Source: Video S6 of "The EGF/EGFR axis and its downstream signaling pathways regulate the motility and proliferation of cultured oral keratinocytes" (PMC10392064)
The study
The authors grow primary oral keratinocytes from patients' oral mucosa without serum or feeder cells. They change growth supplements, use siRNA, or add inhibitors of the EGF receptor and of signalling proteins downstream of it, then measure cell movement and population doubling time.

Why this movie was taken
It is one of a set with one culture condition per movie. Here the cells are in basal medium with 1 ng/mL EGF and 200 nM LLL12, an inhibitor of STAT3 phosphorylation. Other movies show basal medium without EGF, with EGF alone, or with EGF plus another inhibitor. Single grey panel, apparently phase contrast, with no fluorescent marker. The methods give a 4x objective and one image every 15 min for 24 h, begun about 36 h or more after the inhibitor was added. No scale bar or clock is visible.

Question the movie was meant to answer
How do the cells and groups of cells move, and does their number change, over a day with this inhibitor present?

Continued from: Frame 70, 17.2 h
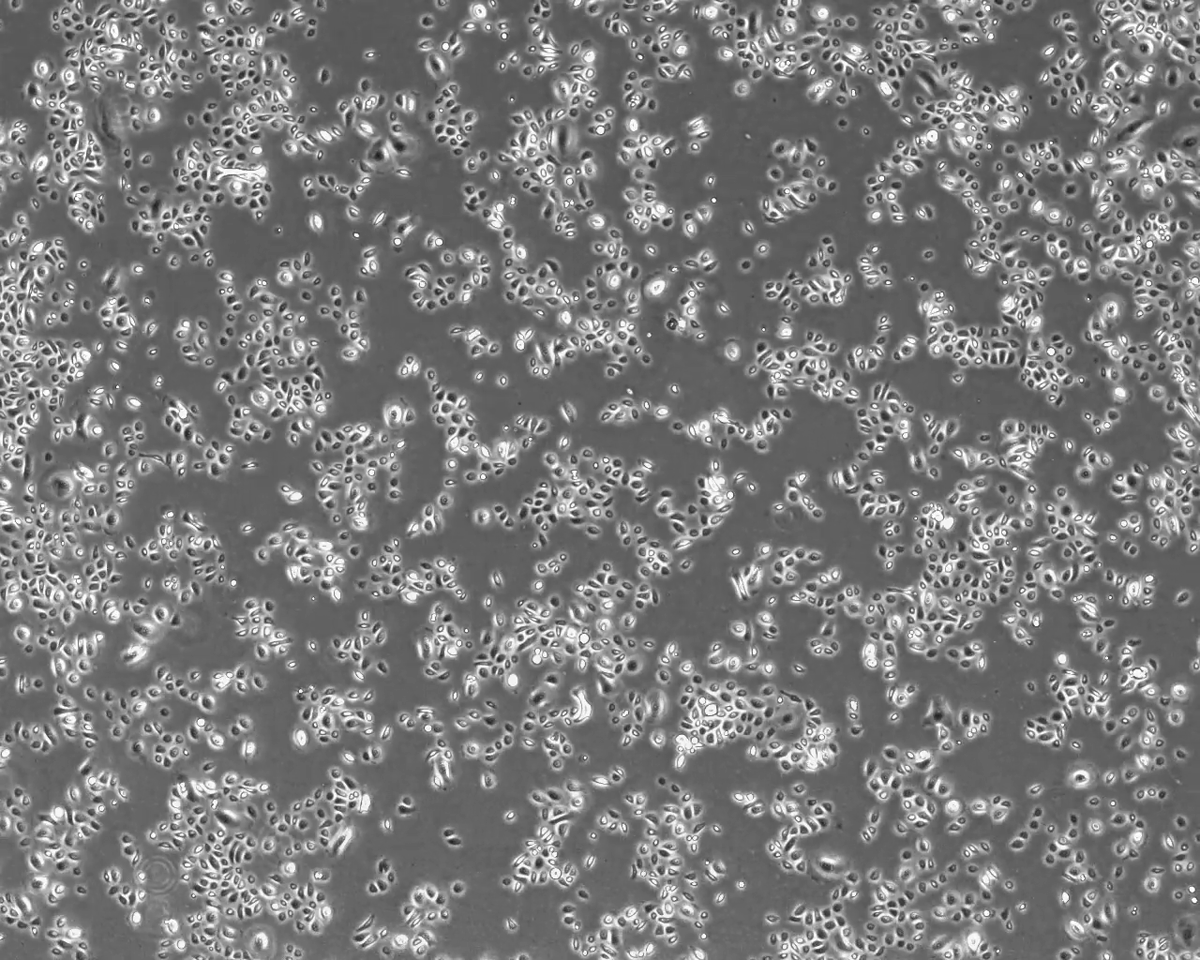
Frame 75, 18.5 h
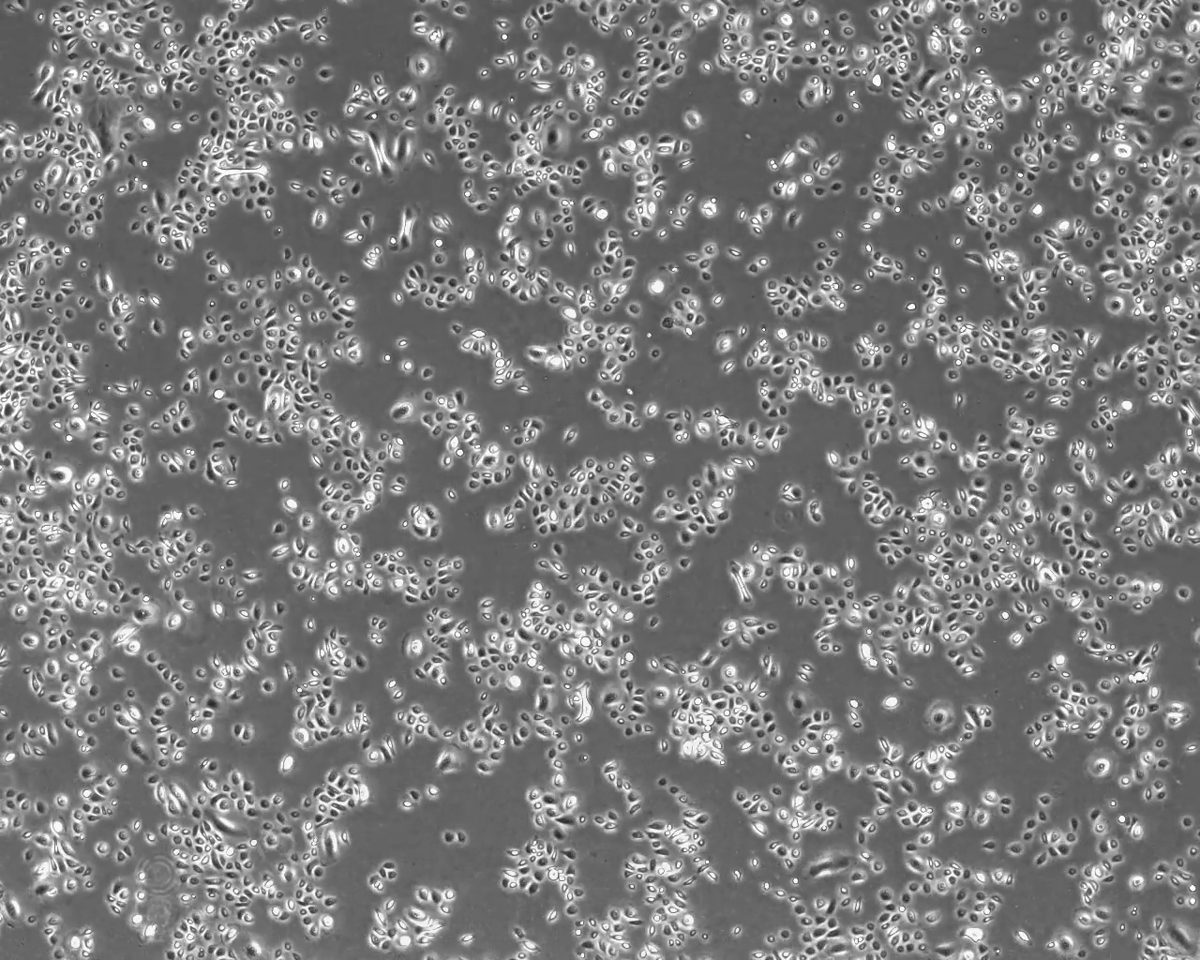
The keratinocytes still join and split under LLL12, with joining prominent left of centre. Two neighbouring clusters there extend toward each other and make a continuous band by about 18.2 h, while the island above reaches down until only narrow gaps remain at 18.5 h. Close by, a few spindles draw together by 18.0 h into a rounded cluster that stays isolated. Probably protrusions make the first contact and cadherins hold it, with retraction rounding up groups that meet no neighbour; chance convergence could look similar.

The oval island in the lower centre starts opening by about 17.5 h: its left half stays compact while the right half scatters around the large flat cell's former place, so that cell was not a lasting anchor.

In the upper left, newly stretched cells appear beside bare substrate, suggesting crawling with delayed rear release. The large bright central cell is round again and undivided. Divisions are seen elsewhere at 18.2 and 18.5 h, the latter leaving two small daughters at the edge of a lower-right group. Cell number is nearly 40% above the start. Movement is slower: at equal crowding, steps are at least a fifth shorter than in the first hour, and isolated cells' steps are nearly halved.

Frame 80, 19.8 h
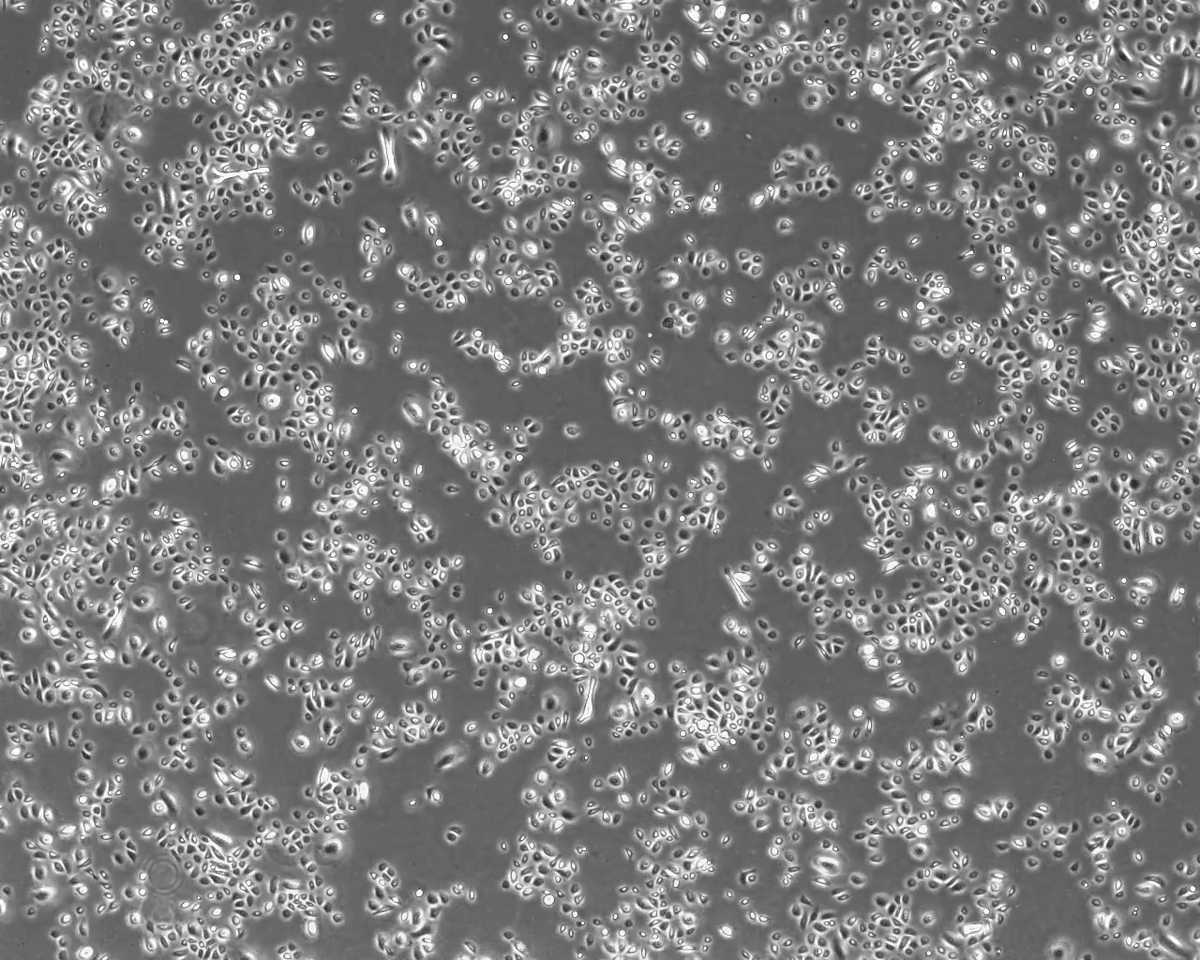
The keratinocytes still link and part under LLL12, with the two outcomes side by side. In the centre, the diagonal chain draws into a thicker band and joins the neighbouring island by about 19.5 h; together they make an arch around bare substrate by 19.8 h. Farther right, a long chain thins and parts, and its lower cells gather into a compact cluster. Probably cadherin contacts hold where several cells meet, while a narrow chain yields to opposing traction and its freed end contracts; independent turns could look similar.

Stretched cells differ too. In the upper left, one beside bare substrate stays long, whereas its neighbour swings round and shortens by about 19.2 h, consistent with rear release. Below the central island, a thin cell lengthens as the string beneath it disperses, suggesting a rear adhesion that has not let go.

The large bright central cell can be followed as it turns oval and then spreads sideways by 19.5 h; it stays a single cell. Smaller rounded cells do cleave, at 18.8 and 19.2 h. Cell number is more than 40% above the start, and islands fill as daughters stay nearby. Steps remain at least a fifth shorter than in the first hour at equal crowding.

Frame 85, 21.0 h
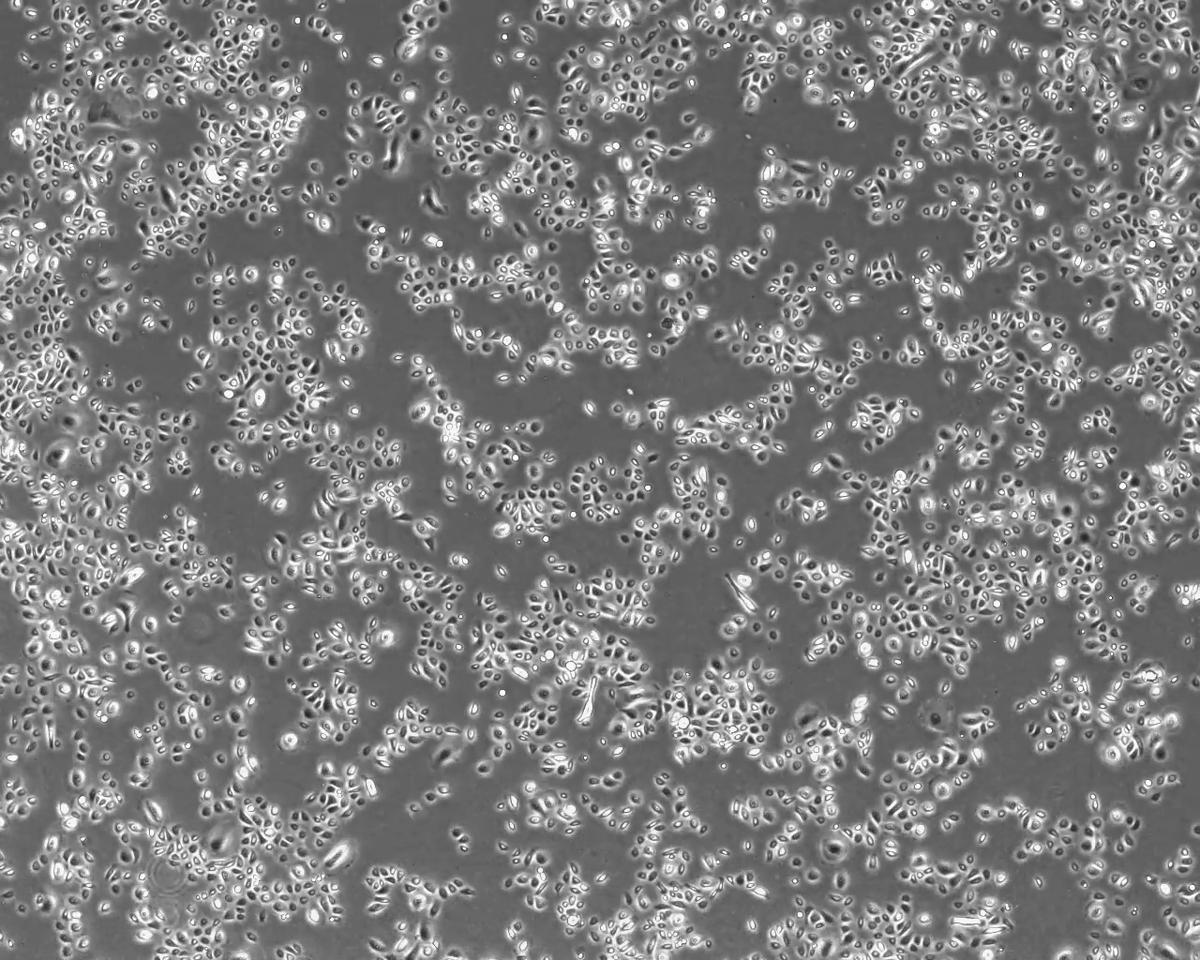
The keratinocytes still move contacts from one neighbour to another in LLL12. The arch completed at 19.8 h was brief: by about 20.5 h its right limb has drawn into a rounded cluster, and a gap separates it from the band. Just below, the central island and the dense oval island beside it come together. Broad, elongated cells line up across the space between them from about 20.5 h, nearly closing it by 21.0 h as the oval island widens. Probably protrusions meet and cadherin contacts begin to hold them there, while retraction separates the arch; independent crawling could look similar.

The thin cell below the central island keeps its length and place as neighbours rearrange, suggesting slow adhesion turnover. In the upper left, two stretched cells let go. The long one beside bare substrate is much shorter by 21.0 h. A very bright, branched cell that had spanned its island since the start draws in one end at about 20.5 h and contracts into a compact body, consistent with delayed rear release.

Divisions continue, with rounded cells cleaving at 20.5 and 20.8 h; cell number is nearly half above the start. Steps are about a quarter shorter than in the first hour at equal crowding.

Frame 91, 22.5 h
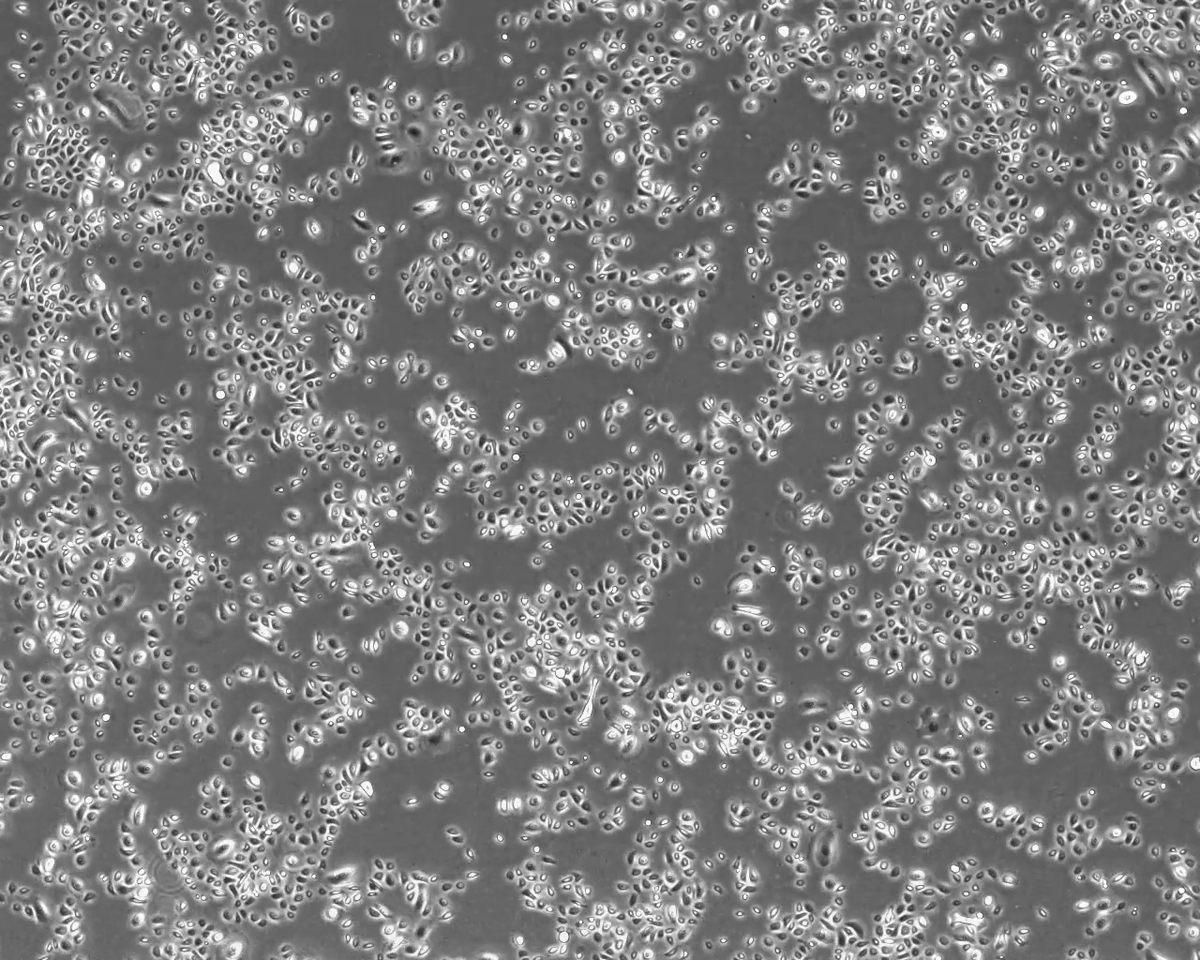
The keratinocytes keep re-forming links they recently lost in LLL12. The rounded cluster that split from the arch rejoins its neighbours: by about 22.2 h the small groups beside it have drawn into one continuous band, and by 22.5 h its upper end touches the remains of the band above, which has itself thinned and broken up. The dense oval island stretches into a slanting band without fusing broadly with the central island, so the joining that looked likely at 21.0 h stays narrow. Probably protrusions and new cadherin contacts rebuild the links where cells converge, while traction opens others; independent crawling could look similar.

Stretched cells differ again. The thin cell below the central island keeps its length, whereas a long cell beside the neighbouring bare patch shortens and turns, consistent with rear release. Large flat cells near both upper corners appear longer, so cells that barely travel may still change shape.

Rounded cells cleave at 21.2 and 21.8 h, and the pair from 21.2 h spreads side by side within half an hour. Cell number is now about half above the start. Migration persists, with steps roughly a quarter shorter than in the first hour at equal crowding and more than that for isolated cells.

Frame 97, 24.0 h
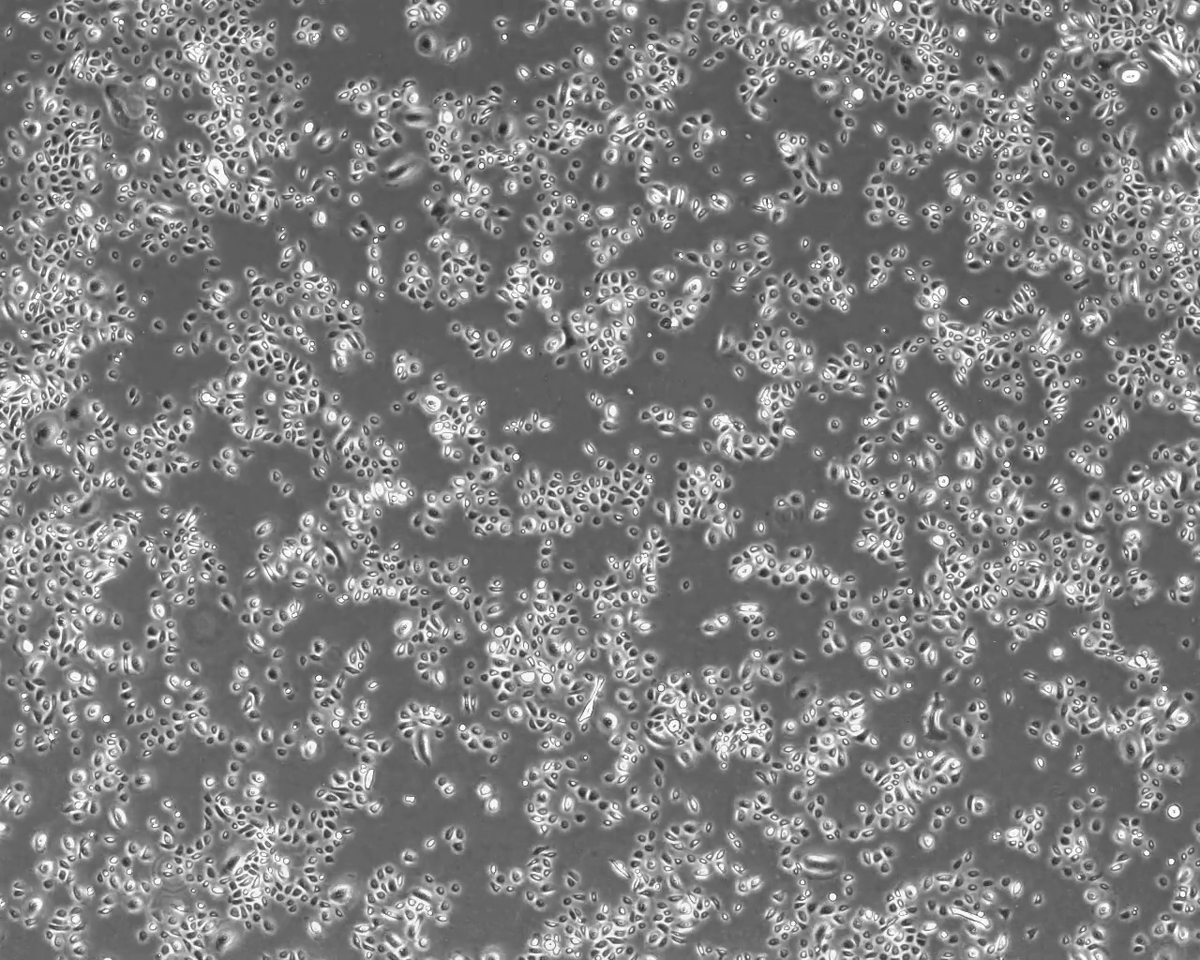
The keratinocytes finish the day in LLL12 still exchanging neighbours. On the right, a small rosette stays compact until about 23.2 h, then opens. By 23.5 h its cells string toward the chain below, nearly linking with it, as that chain, bunched by about 23.0 h, gains side-by-side elongated cells by 24.0 h. Near the centre, the band that looked continuous at 22.5 h parts into upper and lower clusters, while scattered cells beside it gather into a short crosswise band by 23.8 h. Probably protrusions seed new cadherin contacts while traction opens narrow ones; independent crawling could look similar. The thin cell below the central island still holds its place, consistent with slow adhesion turnover.

Over 24 h, migration persists and islands neither seal into a sheet nor scatter completely. If STAT3 phosphorylation is blocked, it is dispensable for movement as such, but cells have slowed: at equal crowding steps are about a quarter shorter than at the start, and nearly half for isolated cells. Divisions continue to 23.2 and 23.5 h. Cell number has risen by at least half, and occupied area from about 53% to 75% of the field, so growth also proceeds with the drug present.

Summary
Primary oral keratinocytes crawl on their own while forming contacts, probably cadherin-based, that last only while neighbours move compatibly. They enter the movie adapted to LLL12, as loose islands, chains and many single cells. By 2.2 h many have moved several cell lengths with no shared direction. Groups then keep tightening, stretching and splitting. At 7.5 h chains link into a network, at 12.5 h an arm forms and breaks within half an hour, and an arch completed at 19.8 h parts by 20.5 h. A few stretched cells hold on for hours, probably through slow rear adhesions.

The cells divide throughout. Small cells round up, cleave and spread again (for example at 0.8, 3.5, 8.0, 14.2, 18.5 and 23.5 h). Cell number rises steadily, by about a quarter at 12.5 h and at least half at 24.0 h, and occupied area grows from about 53% to 75% of the field. The culture is still not a sealed sheet. Crawling slows gradually: at equal crowding, steps between frames are about a quarter shorter by the end, and nearly half for isolated cells.

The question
Cells crawl in all directions and groups exchange members all day, and cells divide, so if STAT3 phosphorylation is blocked, neither migration nor growth strictly needs it. Both look reduced, however. In the EGF-alone movie, from a similar starting coverage, area reaches about 86% and the same kind of count rises about 2.5-fold. Early image turnover with LLL12 matches that movie at equal crowding and exceeds that without EGF; later it falls below EGF alone, where little slowing appears. So LLL12 may restrain growth and sustained movement, but this is one movie per condition, and differentiation or other drug effects could contribute. In endothelial cells LLL12 at 100 nM blocks VEGF-induced STAT3 phosphorylation and reduces proliferation and migration (PMC3328460); blockade here needs a phospho-STAT3 assay.

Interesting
1. The coarse island layout outlasts its contacts. A band near the centre and the dense island to its right occupy similar places from 0.0 to 24.0 h. Cells may stay near deposited matrix, such as laminin-332, or be held by neighbours; local division could also preserve the pattern. I am moderately sure of the persistence but unsure of the cause. Test with single-cell tracking, laminin staining and cadherin blockade.

2. A few cells stay stretched for hours while neighbours turn over. The clearest is a bright, branched cell in the upper left, which spans its island from 0.0 h and contracts only at about 20.5 h. Slow rear release is plausible, and these may be differentiating cells. I am confident of the shape, not the cause. Test with paxillin imaging, involucrin staining and myosin inhibition, and compare their frequency without LLL12.

3. One large central cell rounds and respreads repeatedly from about 11.8 h to 20 h and later, changing axis but staying single. Dividing cells behave differently: they are small, stay round for about half an hour, then cleave. So prolonged mitosis is unlikely; contraction cycles in a large, perhaps differentiating or polyploid cell fit better. I am confident of the cycling, not the cause. Test with DNA and actin reporters at higher magnification.

